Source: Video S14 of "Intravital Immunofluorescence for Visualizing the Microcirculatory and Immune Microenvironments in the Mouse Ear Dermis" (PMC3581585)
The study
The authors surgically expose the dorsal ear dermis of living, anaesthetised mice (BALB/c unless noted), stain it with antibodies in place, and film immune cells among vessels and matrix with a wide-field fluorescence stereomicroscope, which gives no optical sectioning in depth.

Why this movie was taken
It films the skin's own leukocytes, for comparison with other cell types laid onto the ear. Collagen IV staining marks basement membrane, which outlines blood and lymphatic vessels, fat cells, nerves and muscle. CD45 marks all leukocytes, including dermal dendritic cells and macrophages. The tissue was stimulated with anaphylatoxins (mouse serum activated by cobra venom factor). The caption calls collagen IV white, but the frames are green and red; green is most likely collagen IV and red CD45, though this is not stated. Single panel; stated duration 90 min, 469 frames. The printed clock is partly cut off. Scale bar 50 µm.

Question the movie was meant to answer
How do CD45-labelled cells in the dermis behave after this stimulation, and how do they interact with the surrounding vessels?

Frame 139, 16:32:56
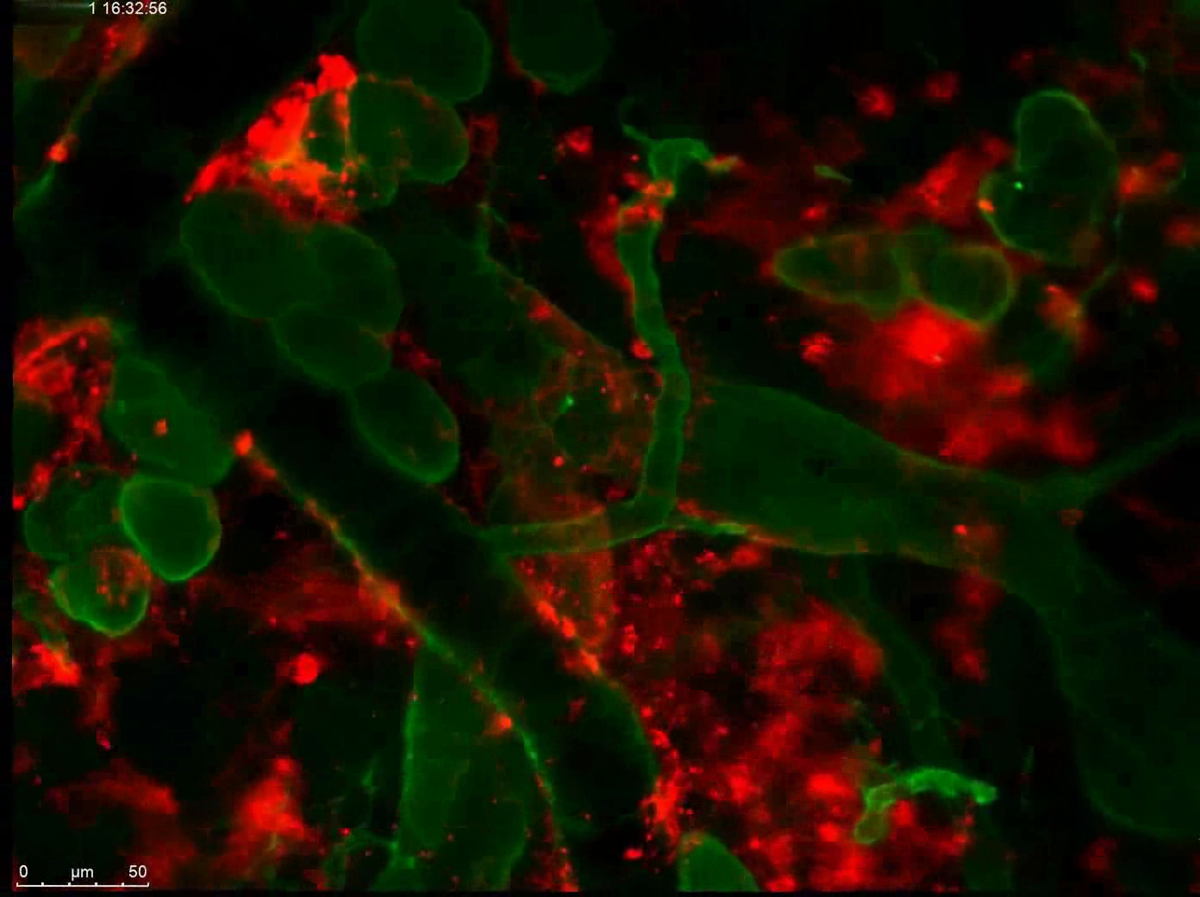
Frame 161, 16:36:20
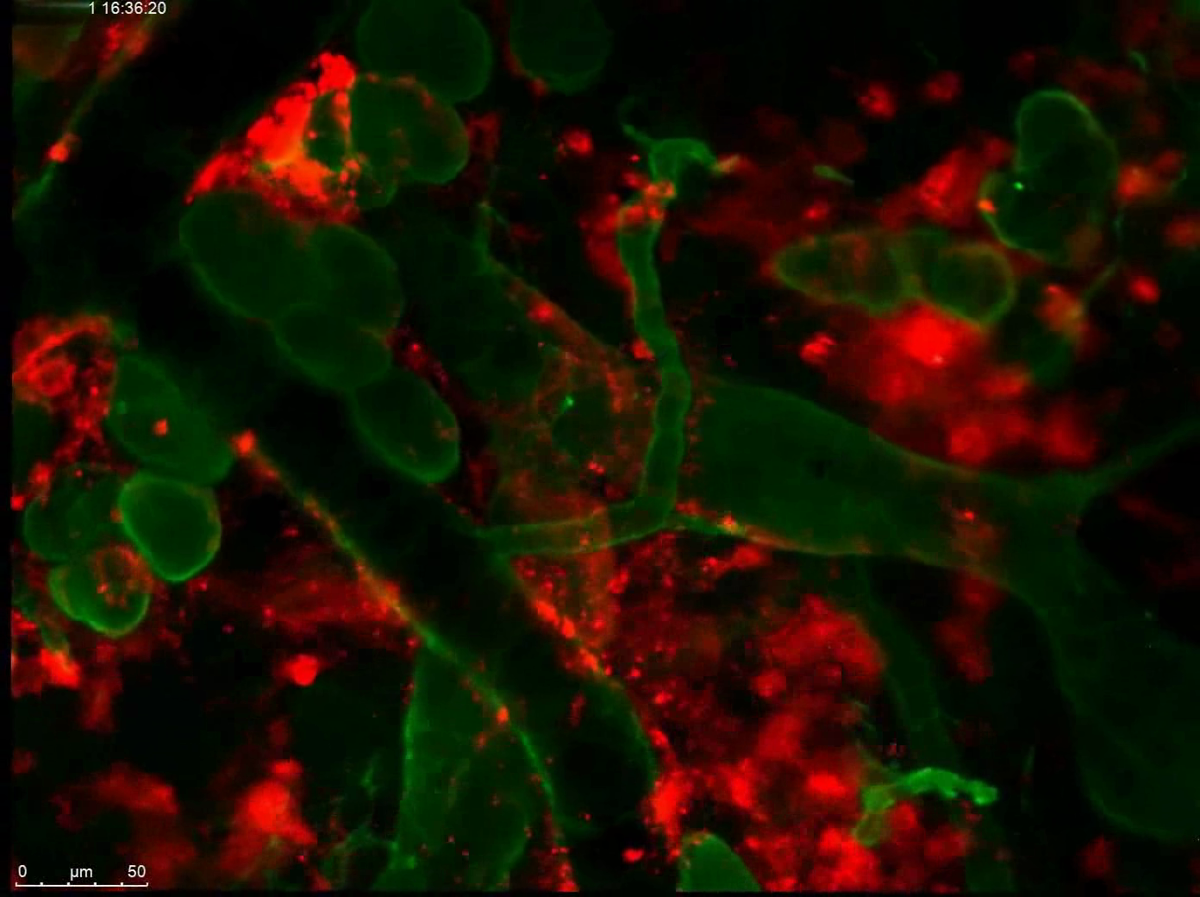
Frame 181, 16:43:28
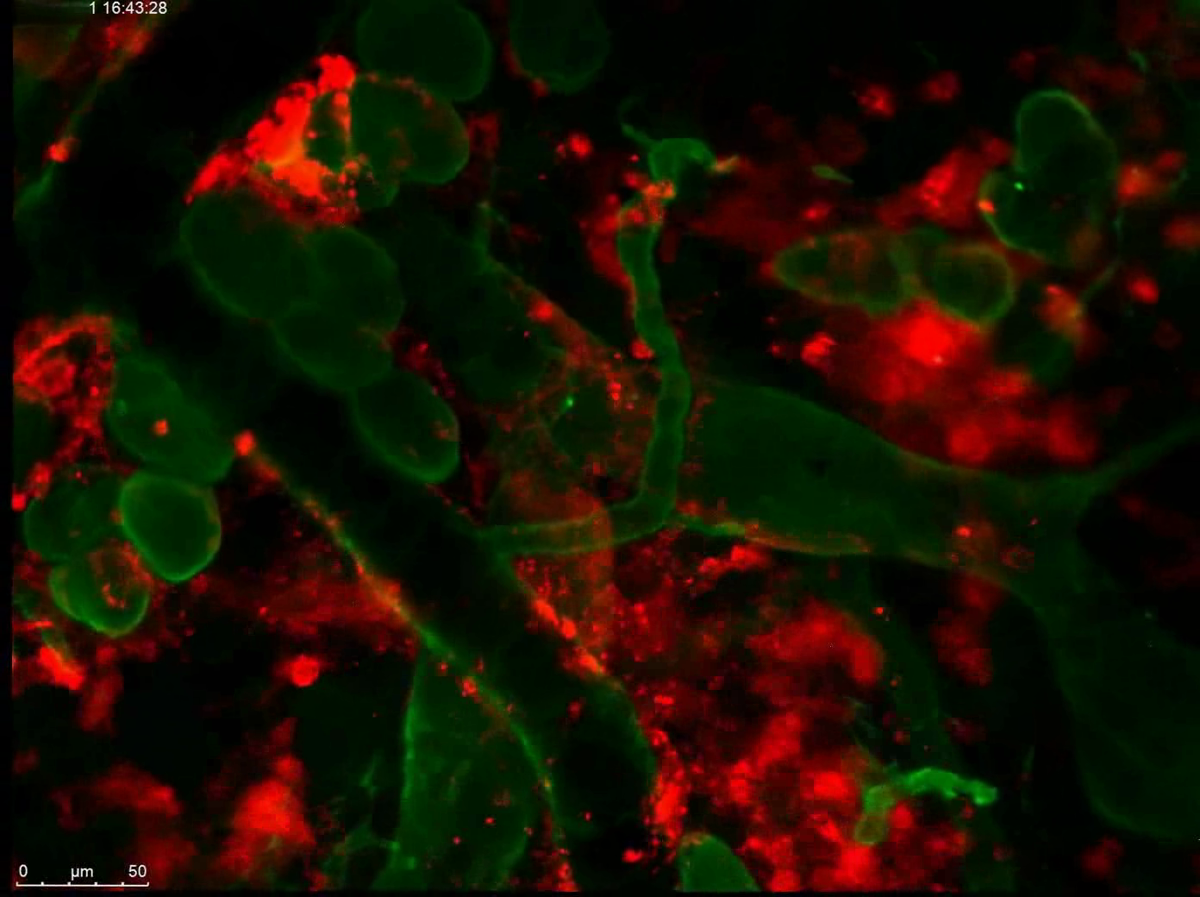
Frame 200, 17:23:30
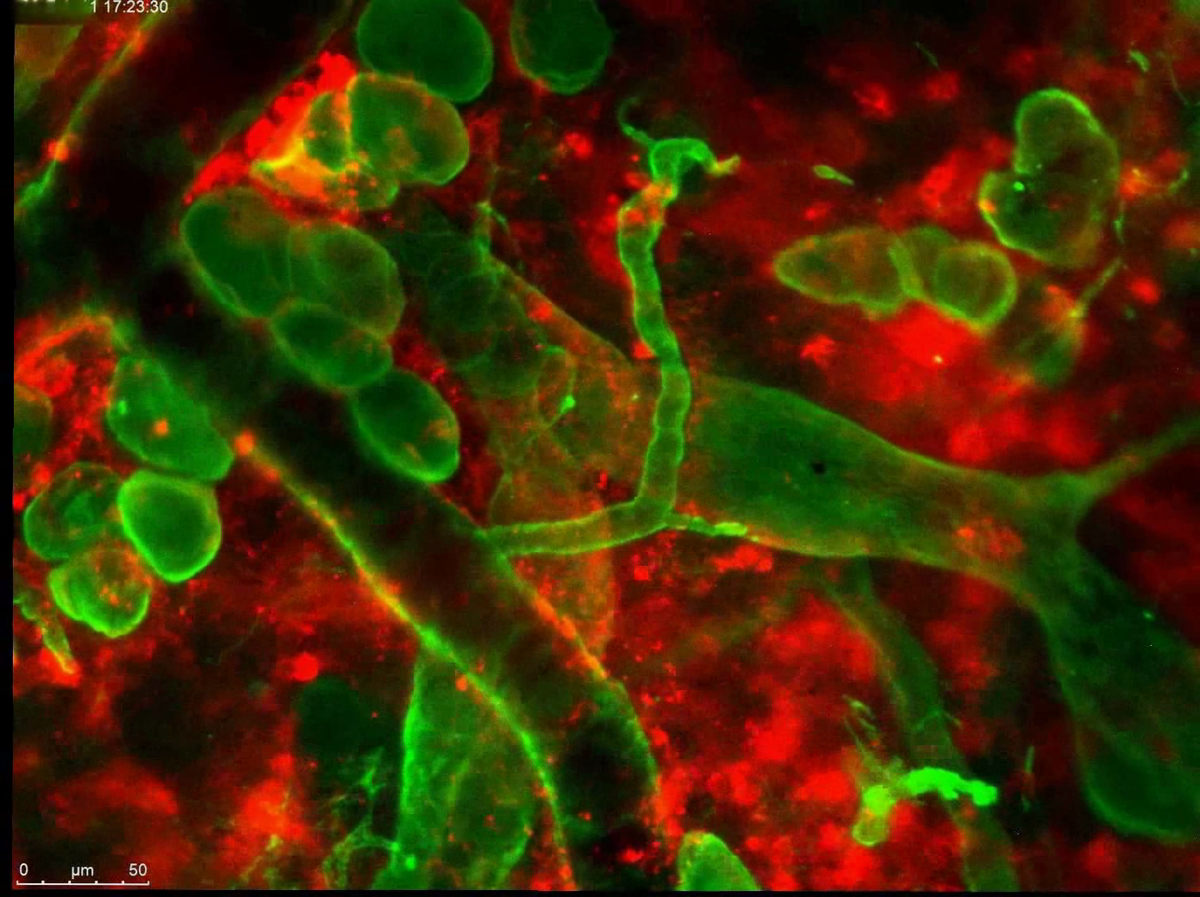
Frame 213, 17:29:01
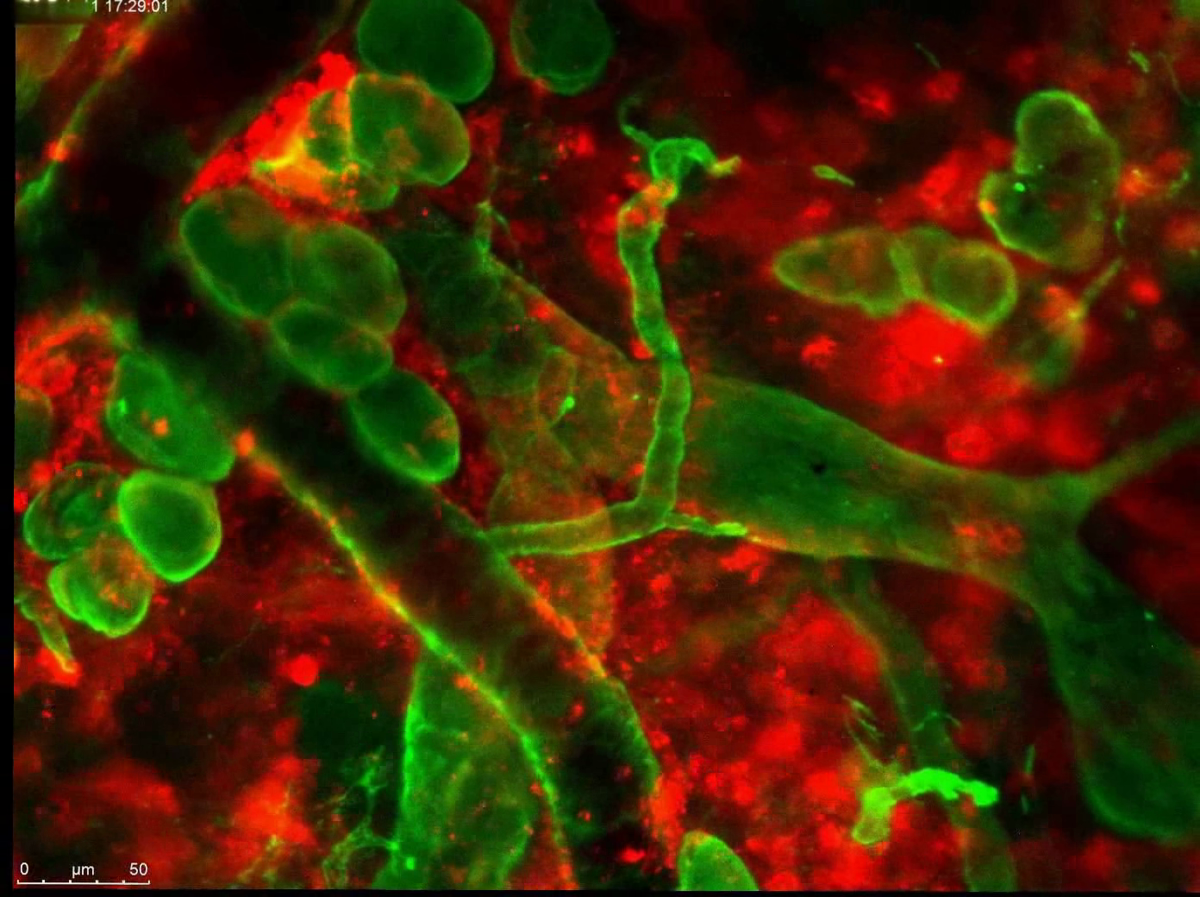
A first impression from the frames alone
Leukocytes repeatedly cross one short stretch of sleeve border, in both directions. The notes and frames show inward and outward crossings of the sleeve's outline at the same stretch across several hours, with a persistent CD45 cluster outside it. Established knowledge: initial lymphatics can have preformed basement-membrane gaps used by dendritic cells. Inference: this may be a two-way portal with a waiting group outside, or a favoured adhesive track where a capillary meets the sleeve. Low CD45 background over the sleeve makes cells easier to see there, and depth is unresolved.

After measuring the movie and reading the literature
Immune cells cross a vessel outline both ways
In inflamed mouse skin, about six immune cells made nine clear crossings (five in, four out) of one 40-µm stretch of a vessel's outline, but the images cannot show whether any cell entered the vessel, and the excess over chance is weak.

What cannot be tested comes first: this microscope gives no depth, so no crossing of the outline can be read as crossing the vessel wall. Optical sectioning is the test a portal needs, and it is missing.

The observation itself holds. In the claimed window nine clear crossings, five inward and four outward, fall on about 40 µm of the sleeve's lower border, made by about six cells. One earlier exit and one probable exit add to these. The last four crossings look like a single cell hovering at the edge.

The portal reading is neither shown nor excluded. Automated tracking found 13 crossings here and 8 elsewhere on the scored border. Motile cells are dense here, and red haze hides others along parts of the upper edge. Turning each track about its own centre, which keeps density and motility, predicts 9.4 crossings (95% range 5-14, P=0.07); the largest clump is ordinary (P=0.29). This test would catch eight extra crossing tracks almost always, three only a third of the time.

Several measurements go against a purely ordinary reading. The border here is crossed more per detection (5.7 per 100) than nearby parallel lines outside it (2.8-4.9) or up to 40 px inside (2.7-4.9), although lines 50-60 px inside are crossed more (8.5-8.8). The upper border is crossed less than predicted (2 against 5.7, P=0.04). One cell stays at the margin for about 13 minutes, one elongates then rounds up, and one dims and broadens briefly as it crosses. These fit a favoured track along the stub, or less likely an opening.

On the other side, the clearest entry takes under a minute, without the minutes-long arrest that the paper takes as its sign of intravasation. The supposed waiting group is present from the first frame and nearly stationary, probably resident macrophages, which is inferred. In cropped windows of S5 and S13, automated tracks also cross lymphatic outlines both ways, with no hotspot above the null.

Fig. 8b of the source paper already draws tracks across this border without comment, and the text says wide-field imaging cannot prove entry. Preferred lymphatic entry sites are known from confocal work. What remains new is only the two-way count at one stretch in one movie. Patrolling over the vessel surface is the likeliest cause, at about 60%.

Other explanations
1. Favoured adhesive track where the stub or outside macrophages meet the sleeve, without breaching the wall: about 25%. For: locally raised border rate; cells pass over the bright stub tip; two exits merge with the cluster. Against: stub subspot 5 vs 4.0 expected. No adhesion or chemokine marker was imaged.
2. True two-way basement-membrane portal: about 10%. For: the raised rate, the hovering cell, the elongating cell and the transient dimming above; portals are known in initial lymphatics. Against: the excess is not significant overall, the clearest entry has no arrest, no collagen IV gap was resolved, and depth is unknown. A review says that DCs, unlike T cells, were not seen to leave lymphatic lumens, but CD45 does not separate these cells.
3. Waiting group outside: under 5%. The cluster is present from frame 1 and nearly stationary, like resident macrophages (inferred), though cells merge with it.
4. Tracking or compression artefact: under 5% for the 9 clear events, seen frame by frame; the automated totals include wrong links.

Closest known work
Nearest: PMC3581585 (source, opened): same field, tracks drawn across this border in Fig. 8b, and cells described as crawling over lymphatic basement membrane. Left as new: only the count and two-way direction at this stretch.
PMC11294460 (opened): DCs prefer multicellular junctions when entering lymphatics, 48.5% of 33 events in ear explants, by confocal. Same question of preferred sites, with junctions labelled; the passages I read concern entry, not two-way traffic.
PMC3856852 (review, opened): basement-membrane portals and intralymphatic crawling.
PMC8161367 (review, opened): leukocytes patrol in capillaries for hours; T cells but not DCs occasionally exit to tissue.
PMC6440485 (abstract only): DCs and T cells arrest and cluster in ear lymphatics.
PMC2806476 (preformed portals): not available to open, known through citations.
PMC9672103, PMC6456621, PMC8437435 (abstracts only): neutrophil hotspots in blood vessels.

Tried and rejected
Raw crossings per border length: looks like a hotspot (13 of 21) but ignores visibility and density; replaced by crossings per detection, parallel lines and a rotation null. Cell size and brightness as a depth cue: they change briefly at the border in one cell but cannot tell over from inside in wide-field. A larger S5/S13 run returned no output and was replaced by smaller windows. Not run: a test of this stretch's share of all crossings with visibility corrected; hand checks of S5 and S13; tracking in S12 and S8.

